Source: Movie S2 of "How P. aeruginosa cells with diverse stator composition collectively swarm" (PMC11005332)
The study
The single flagellum of the bacterium Pseudomonas aeruginosa can be powered by two stator sets, MotAB and MotCD. The authors compare wild type with mutants lacking one set, in liquid and in crowded swarm-like conditions.

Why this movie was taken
To score individual flagella in a dense crowd. The strain is PA14 ΔmotCD, so only MotAB stators remain. A minority of cells (5–20% of the mix) carry FliC T394C, a flagellin mutation that lets Alexa Fluor 488 maleimide stain the filament; the other cells are present but unstained and not visible. Cells were taken from the edge of a swarm-plate colony, placed on 0.55% agar under a coverslip, incubated about 3 h at 37°C and filmed near the edge of the crowd. One grayscale fluorescence panel; bright shapes are stained flagella. No clock or scale bar is seen in the two frames supplied. The full camera field was 133 µm wide, but whether this file is cropped is not stated. Recording was at 10 or 1 frames per second; which applies here is unclear.

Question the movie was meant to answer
Which stained flagella are rotating and which are not during the recording?

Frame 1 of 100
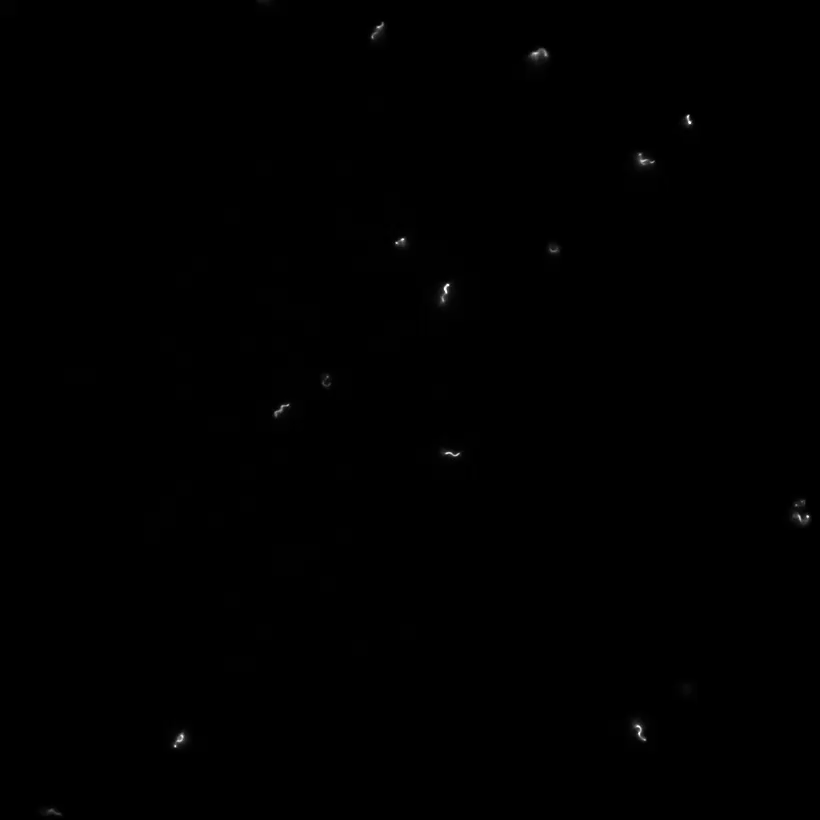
Each P. aeruginosa cell normally carries one polar flagellum, a rigid helix of FliC flagellin turned by a rotary motor in the envelope. Stator units anchored around the rotor convert ion flow into torque, and the turning helix pushes or pulls the cell. Wild type can draw on MotAB and MotCD; these ΔmotCD cells have only MotAB, which in earlier work supports swimming in liquid but poor swarming. The experiment asks whether MotAB motors keep turning when neighbours and a wet agar surface raise the load.

About fifteen labelled filaments are scattered among a crowd whose bodies and unlabelled flagella are invisible, so the dark gaps are probably packed with cells. Several filaments show their helical form as crisp waves of one to a few bends, most clearly the pair near the centre and the one at lower right. Others appear as faint arcs or near-rings, probably helices viewed close to end-on, curled, or partly out of focus.

A sharp wave fits a stalled motor, but also one turning slowly relative to the exposure, and a hazy filament could be spinning or simply defocused. This single frame therefore cannot sort rotating from stopped flagella; a waveform that shifts or holds across later frames will.

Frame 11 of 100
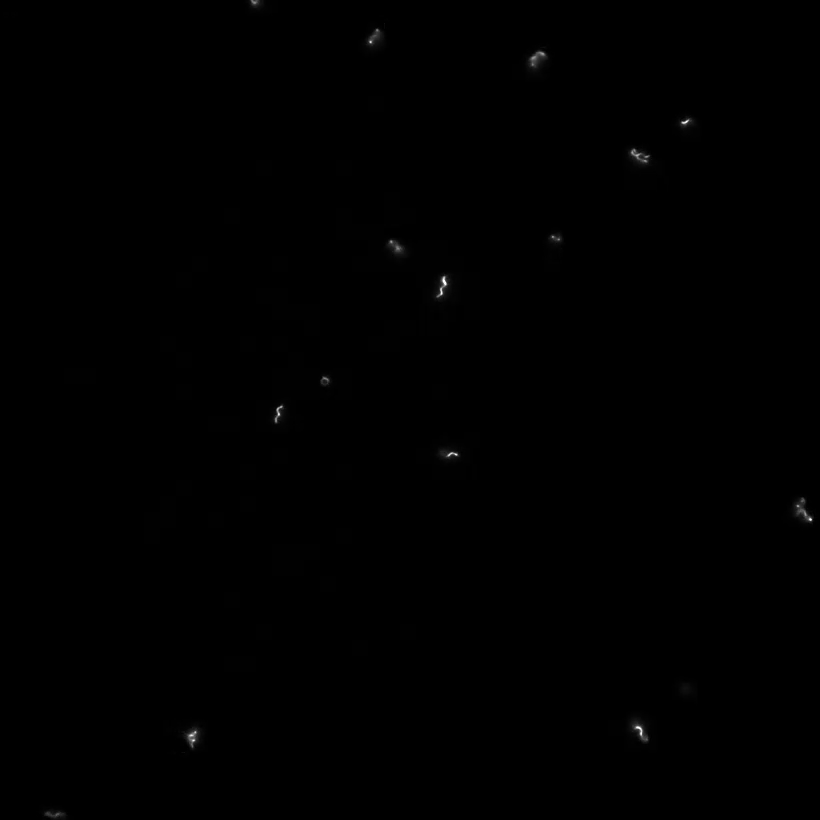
Most of these ΔmotCD cells are going nowhere: nearly every labelled flagellum stays within about its own length of where it began. The small shifts differ in direction from cell to cell, so neighbours are probably jostling them rather than the whole field drifting.

The lower-left flagellum behaves differently. Its outline smears, fans out and changes from frame to frame before sharpening into a compact, multi-lobed shape, making it the best candidate for a turning motor, although a tumbling cell could look similar. The lower-right helix keeps much the same wave, as a stalled motor would. The horizontal filament near the centre swaps trough for crest early, then largely holds that phase, which suggests a brief partial turn or body roll rather than steady spinning.

The short filament at upper right shrinks to a spot and reappears at a new angle, probably because its cell tipped. The left-central near-ring persists, supporting an end-on helix, a view that hides rotation.

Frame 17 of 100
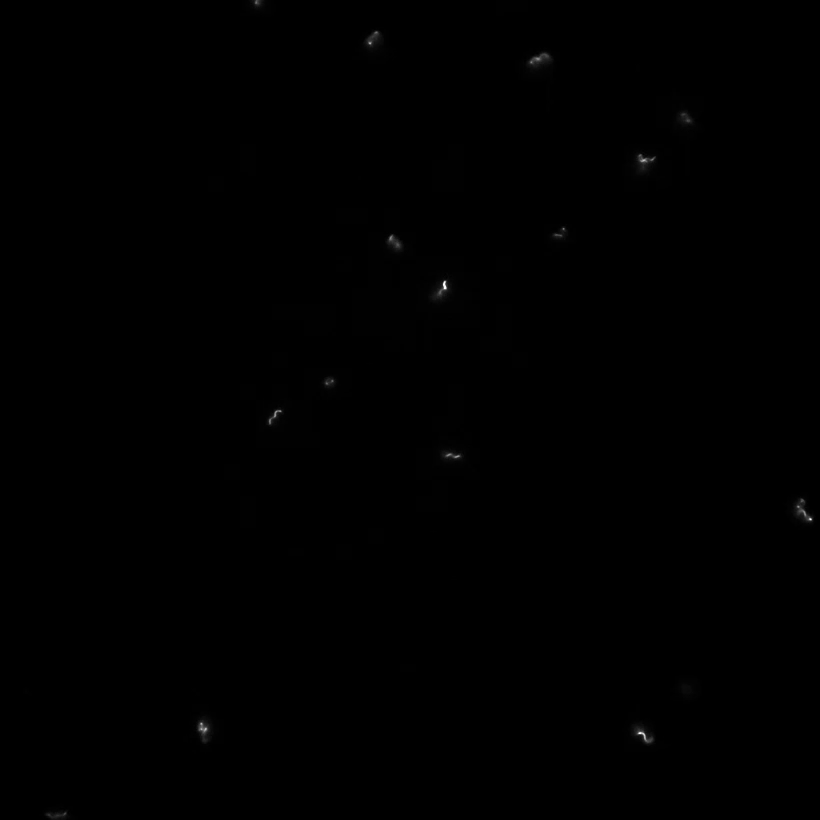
Most of these flagella are being slowly tilted and carried with their cells rather than visibly spinning, as expected if the MotAB motors are stalled and neighbours push on the bodies. The left-central helix keeps its wave while leaning over gradually, and the lower-right one keeps its bend as it swings. The branched signal at the right edge, possibly two filaments, barely changes, making it the steadiest non-rotating candidate.

The neighbouring near-ring opens into two spots, which supports an end-on helix that has now tipped. The brightest central filament loses focus along its lower part, probably as that end tilts out of the focal plane.

The horizontal filament ends its long hold: one crest becomes two slanted segments by frame 14, which then flatten into a crest and a trough by 17. Such intermittent shifts could come from partial rotation, body roll or tilt. The lower-left flagellum reshapes quickly until frame 14, nearly holds a bright head and dim tail through 16, then shifts again at 17, all while drifting. It looks more like bursts of turning or tumbling than steady rotation.

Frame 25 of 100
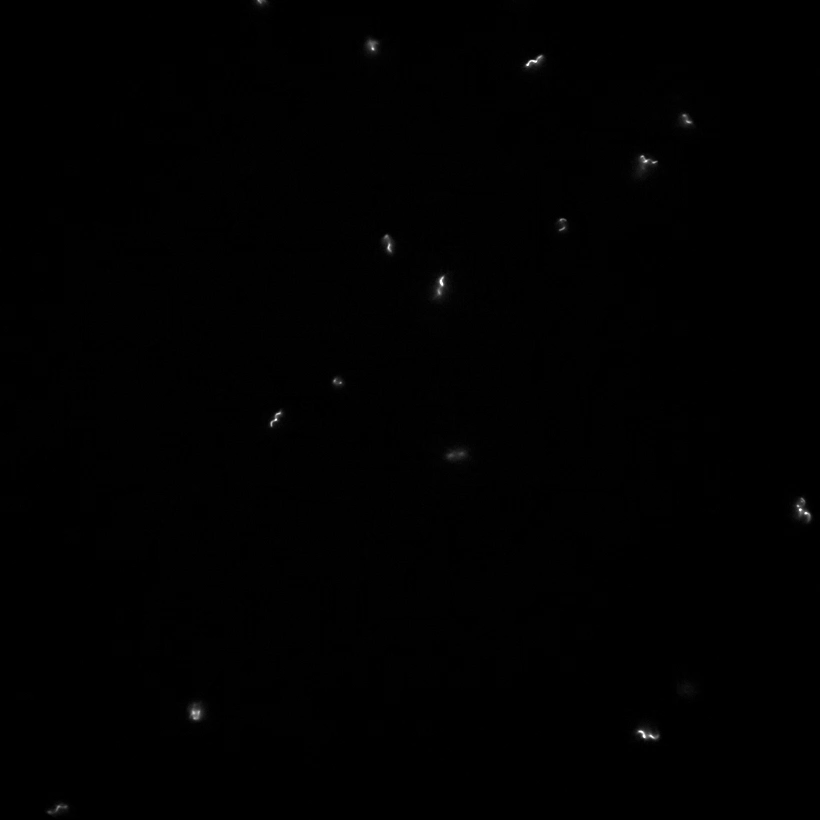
One of these ΔmotCD cells is probably being pushed out of the focal plane, although a MotAB motor starting to spin could look similar at first. The horizontal flagellum below centre steepens the slant of its two segments by frame 21, nearly holds through 23, then abruptly turns hazy at 24. The two segments survive the change as dim lobes with about the same spacing and slant, while the outline widens by roughly half. A helix spinning within the exposure should smear the segments together and stay within its own envelope, so defocus fits better, though slow turning is not excluded.

The lower-left flagellum keeps reshaping, apart from a brief hold at 21–22, as its cell creeps about one filament length toward the top; turning and tumbling both remain possible.

The lower-right and left-central helices show altered wave phases by frame 24 but stay sharp, consistent with a partial turn or body roll. The small filament right of centre becomes two facing arcs, probably as it tips toward end-on. Most cells still stay local, so little of this motor activity, if any, yields sustained swimming.

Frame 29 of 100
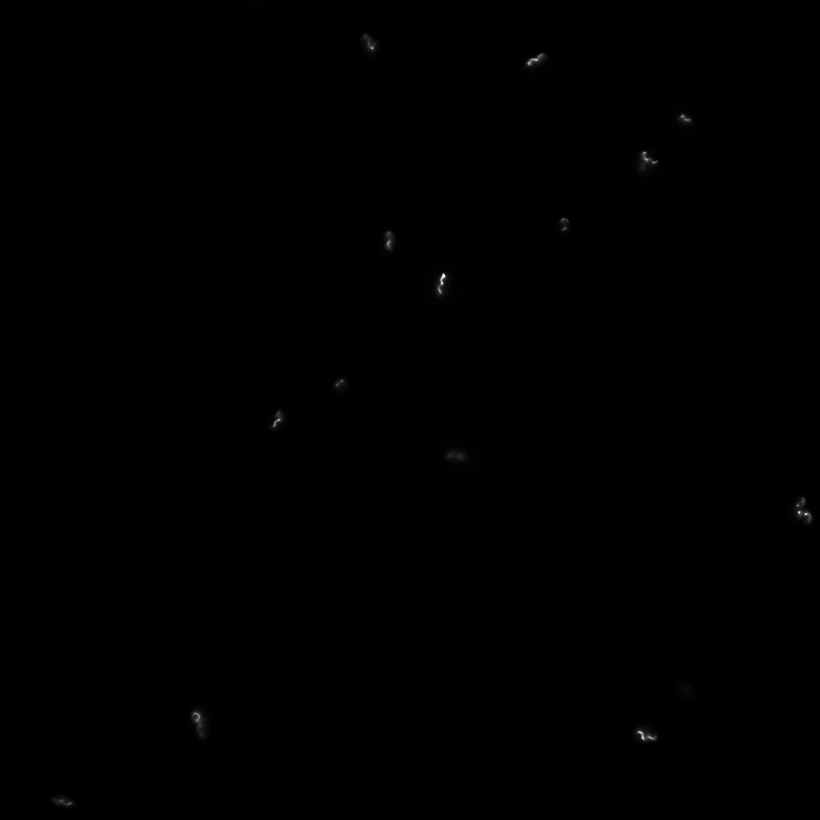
The hazy flagellum below centre still looks like a helix out of focus rather than one driven by a spinning MotAB motor. It keeps two dim lobes about as far apart as its two sharp segments were at 23, and its outline is up to nearly twice as wide as the focused wave. Spinning should smooth out the lobes without widening the helix. The slant tips one way at 25, the other at 27, then levels, so its cell is being rocked. The lower-right helix stays crisp, so this cell has probably moved out of focus by itself.

The lower-left flagellum changes in every frame, stretching at 26, becoming compact through 28, and ending as a small ring with a dim tail. The ring is probably one helical turn seen end-on, so its cell must be changing orientation, whether or not the motor also spins.

Elsewhere, tilt still dominates. The brightest central filament recovers its lower waves, supporting the earlier idea that this end had left the focal plane, while the left-central helix now loses its upper end. The lower-right helix and the branched signal at the right edge nearly hold, as stalled motors would.

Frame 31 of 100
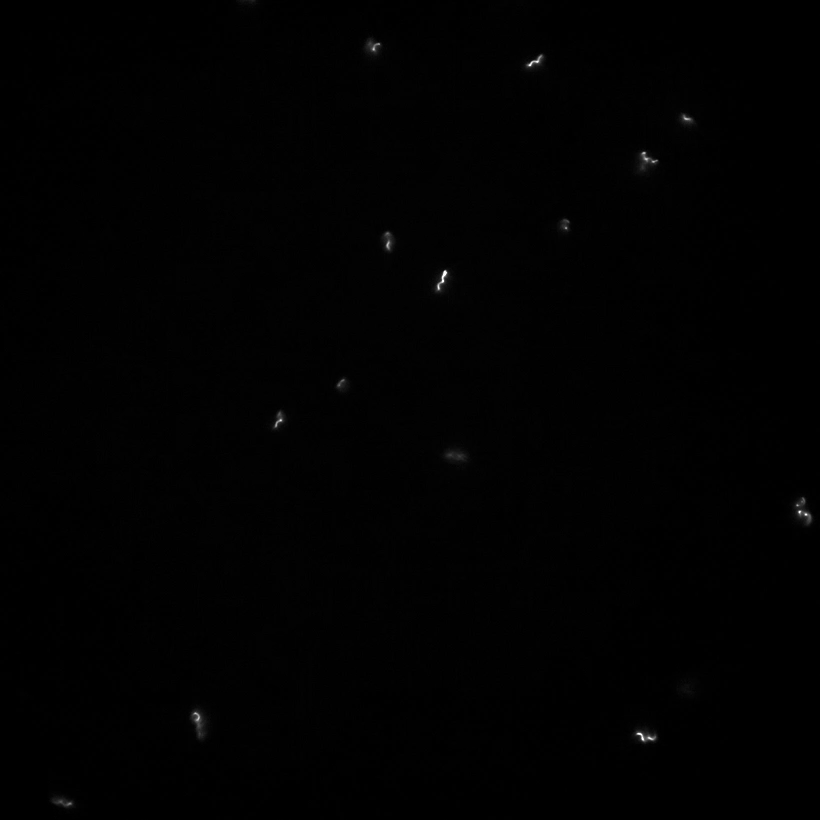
The crowd is still mostly holding these cells in place, but the lower-left cell has changed its behaviour. After reshaping in every frame, its flagellum keeps the same ring and dim tail from 29 to 31. A motor turning steadily should keep shifting that outline, so the cell has probably lodged with one helical turn near end-on; a small rotation could still be hidden in that view.

The horizontal flagellum has now been hazy for eight frames and still shows its two broad lobes. That steadiness favours a filament resting out of focus over one spinning within each exposure, although no sharp wave has yet returned to confirm it.

The flagellum at upper left opens from a bent streak into a hook as its cell shifts slightly, and the brightest central helix changes its wave while leaning. Both could be body roll, tilt or a partial motor turn. The lower-right helix and the branched signal at the right edge nearly hold, remaining the best non-rotating candidates.

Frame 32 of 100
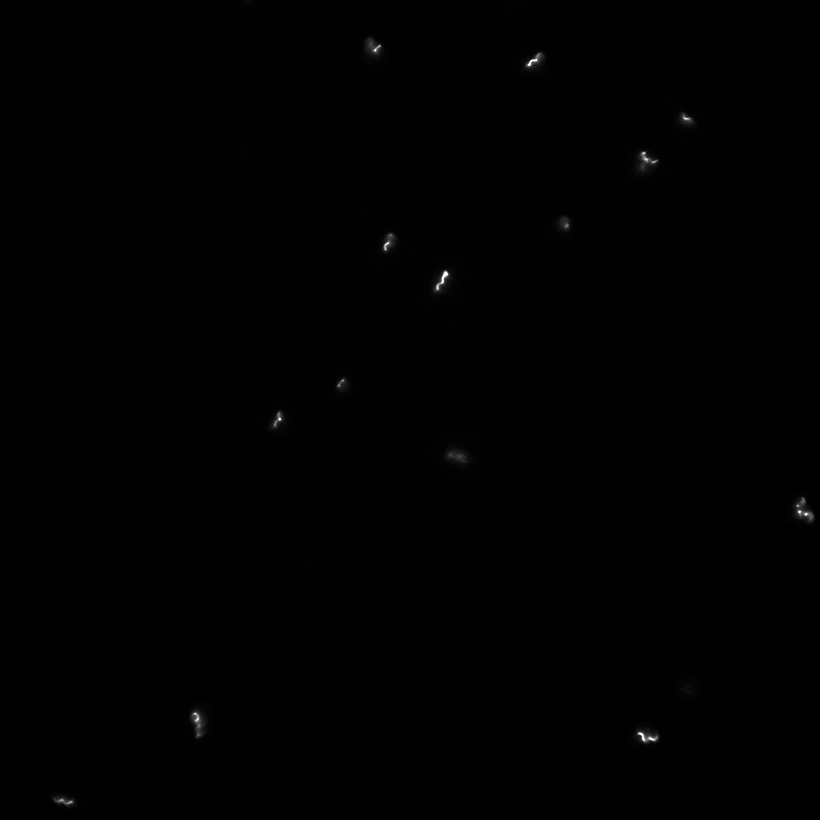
The crowd still holds these cells in place, but the lower-left cell has not fully lodged, as I suggested last time. Its end-on turn opens slightly, from a ring toward a hook, and its dim tail resolves into brighter segments without the flagellum travelling. The filament is probably tipping back into the focal plane, though a small motor turn would also shift its outline.

The horizontal flagellum stays hazy with two broad lobes and tilts slightly, so its cell is still being nudged while out of focus; nothing in this step suggests spinning.

The upper-left hook closes back to a short streak, and the filament beside the brightest central helix changes its bend; such brief changes fit rocking or partial rotation better than sustained swimming. The lower-right wave and the bright spots of the branched signal nearly hold, as expected if those motors are stalled.

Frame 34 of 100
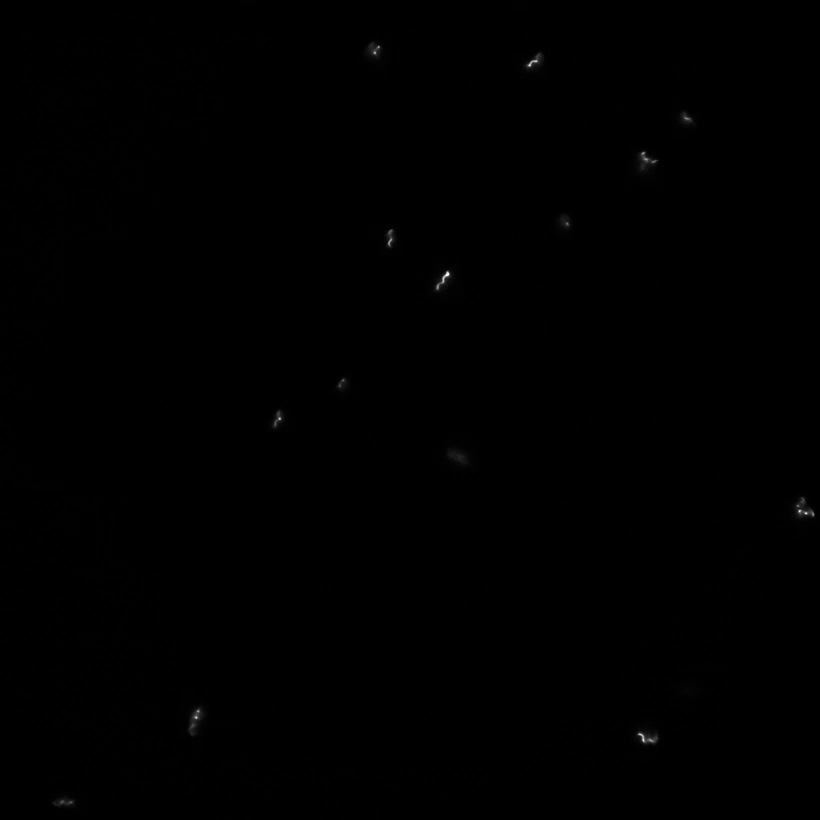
The lower-left ΔmotCD cell is still being reoriented, or is turning its flagellum, without getting anywhere. Its open hook contracts to a bright bend with a hazy tail at 33, then by 34 draws out into a chain of spots leaning the opposite way. The helix has probably swung more side-on, which supports the earlier idea of tipping back into the focal plane, although a motor turn may add to the change.

The flagellum beside the brightest central helix swings upright over both steps, and its blurred upper half sharpens into a second bend. That fits a cell body pushed or rolled by neighbours better than a fast-spinning motor, which would smear the wave.

The horizontal flagellum slants further and stays broad and hazy, as a cell carried along out of focus would. Its dimming at 34 is shared by the other filaments, so it says nothing about this motor. The lower-right helix and the branched signal largely keep their shape, as stalled motors would.

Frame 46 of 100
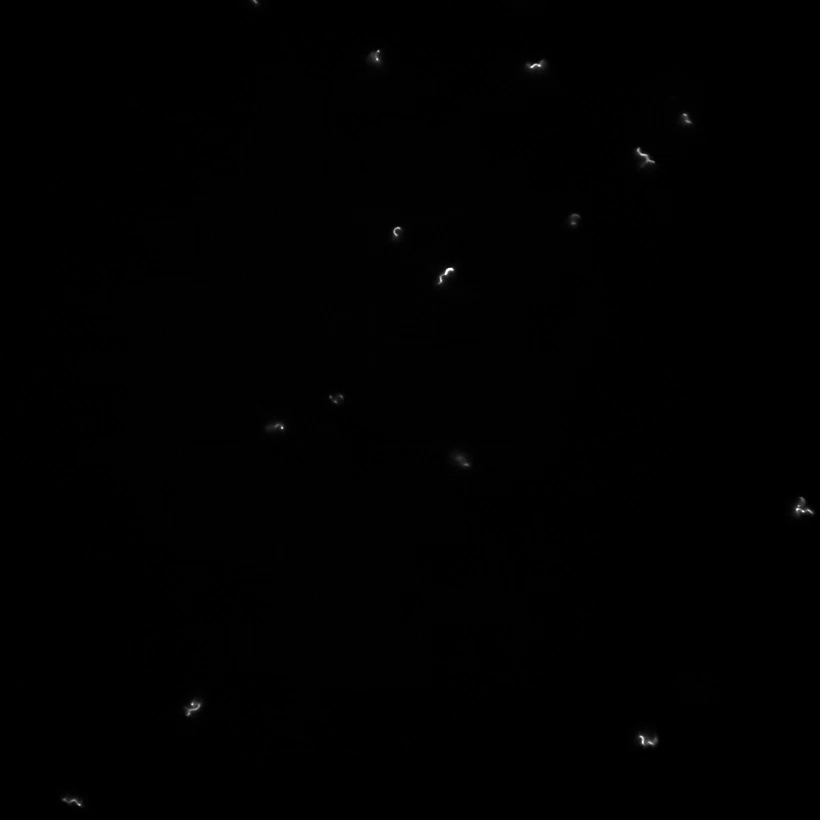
The crowd keeps tipping and turning these ΔmotCD cells, and the hazy flagellum below centre now starts to return to focus. From about frame 44 one end of it condenses into a bright spot while the rest stays diffuse. A filament tilted through the focal plane would do this, whereas spinning should blur most of its length, so defocus remains the better explanation, though slow turning is not excluded.

The helix beside the brightest central one shortens from an upright wave to an open ring by 42 and holds it, so its cell has probably tipped end-on. The left-central helix swings toward horizontal, and its neighbour drifts and opens into facing arcs. Such gradual, unlike movements suit pushing by neighbours.

The lower-left flagellum goes from a chain of spots through a ring to a crisp curl while barely travelling, so tumbling or intermittent turning both remain possible. The lower-right helix and most of the branched signal at the right edge still hold, consistent with stalled MotAB motors.

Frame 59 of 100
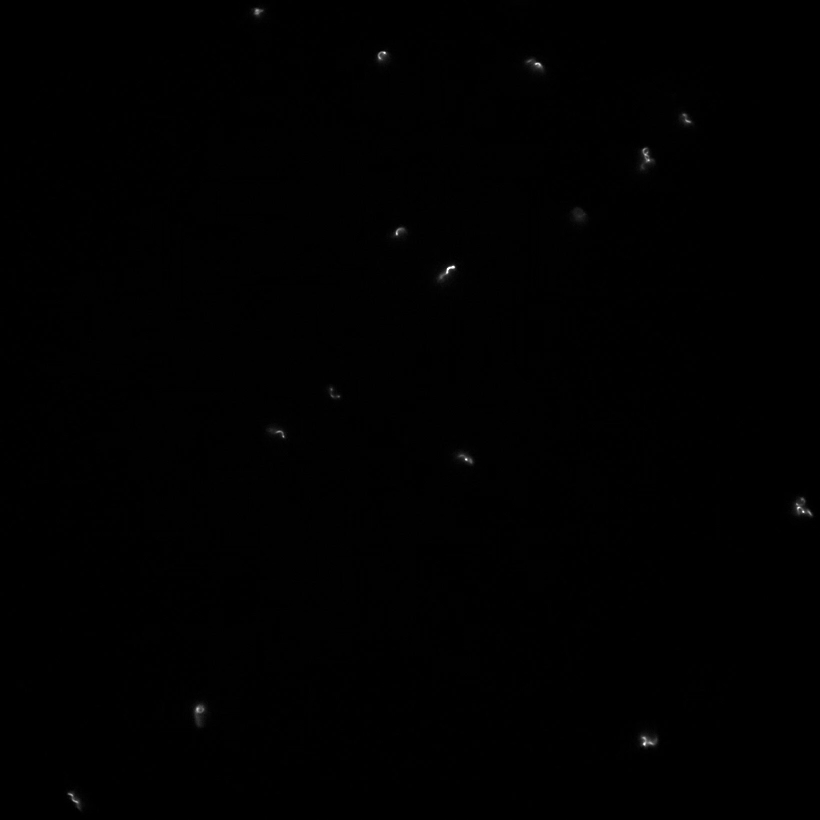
The crowd is still tilting and pivoting these ΔmotCD cells, and the hazy flagellum below centre sharpens step by step, first as a bright end around frame 50 and then along more of its length by 59. A filament tipping back into focus from one end would recover this way, which a spinning helix would not.

The lower-left cell remains a good candidate for an active motor. Its curl stretches into a hazy streak by 50 and contracts at 53, then its tail swings back and forth about a nearly fixed end. Tethered turning would do this, but so could rocking by neighbours.

A second candidate comes fully into view at the top edge at 53. Its flagellum blurs into several strands at 54–55, holds a sharp wave through 58, then collapses to a compact knot at 59. That is as fast as the lower-left changes, and just as open to tumbling.

The helix in the bottom-left corner swings steeply by 53 while keeping its wave, as a stalled filament carried by its cell would. The left-central helix regains its wave, while the small one right of centre fades to haze, probably leaving focus. The branched signal and the lower-right helix nearly hold.

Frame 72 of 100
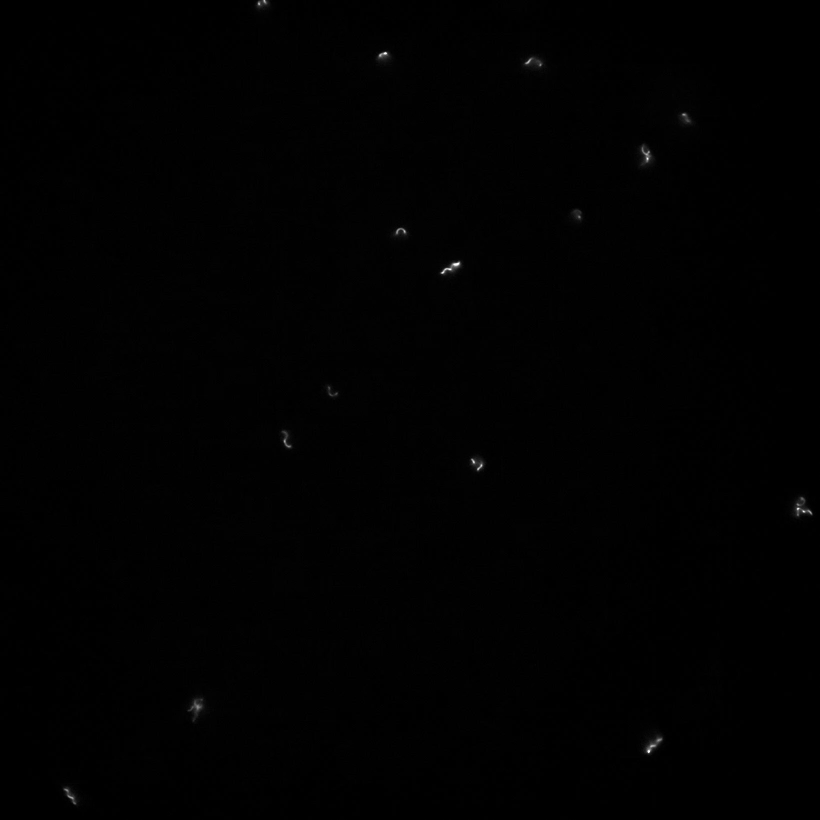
The lower-left ΔmotCD cell now gives its strongest sign of an active MotAB motor. Its flagellum contracts to a bent streak held from 63 to 65, draws into an upright zigzag by 70, then splays into a hazy, many-armed shape at 72. One filament sweeping through several positions within an exposure would look like this, and its neighbours stay sharp in the same frame. A rapidly tumbling cell or overlapping filaments could also explain it, and the cell still barely travels.

The top-edge flagellum is as restless until 66: it smears into several strands at 60, forms a wave, foreshortens at 63 and swings through another wave at 64–65. It then slips to the edge and nearly holds, so this motor, too, may work in bursts.

The flagellum below centre resolves from haze into two crisp segments by 68, further supporting defocus over fast spinning. The left-central helix pivots from near horizontal to upright by 68 while keeping a smooth wave, so neighbours probably pushed its cell.

The lower-right helix swings oblique between 65 and 72, so its cell is less firmly held than it looked; its sharp wave fits a stalled motor carried by the body. The branched signal at the right edge remains a steady non-rotating candidate.

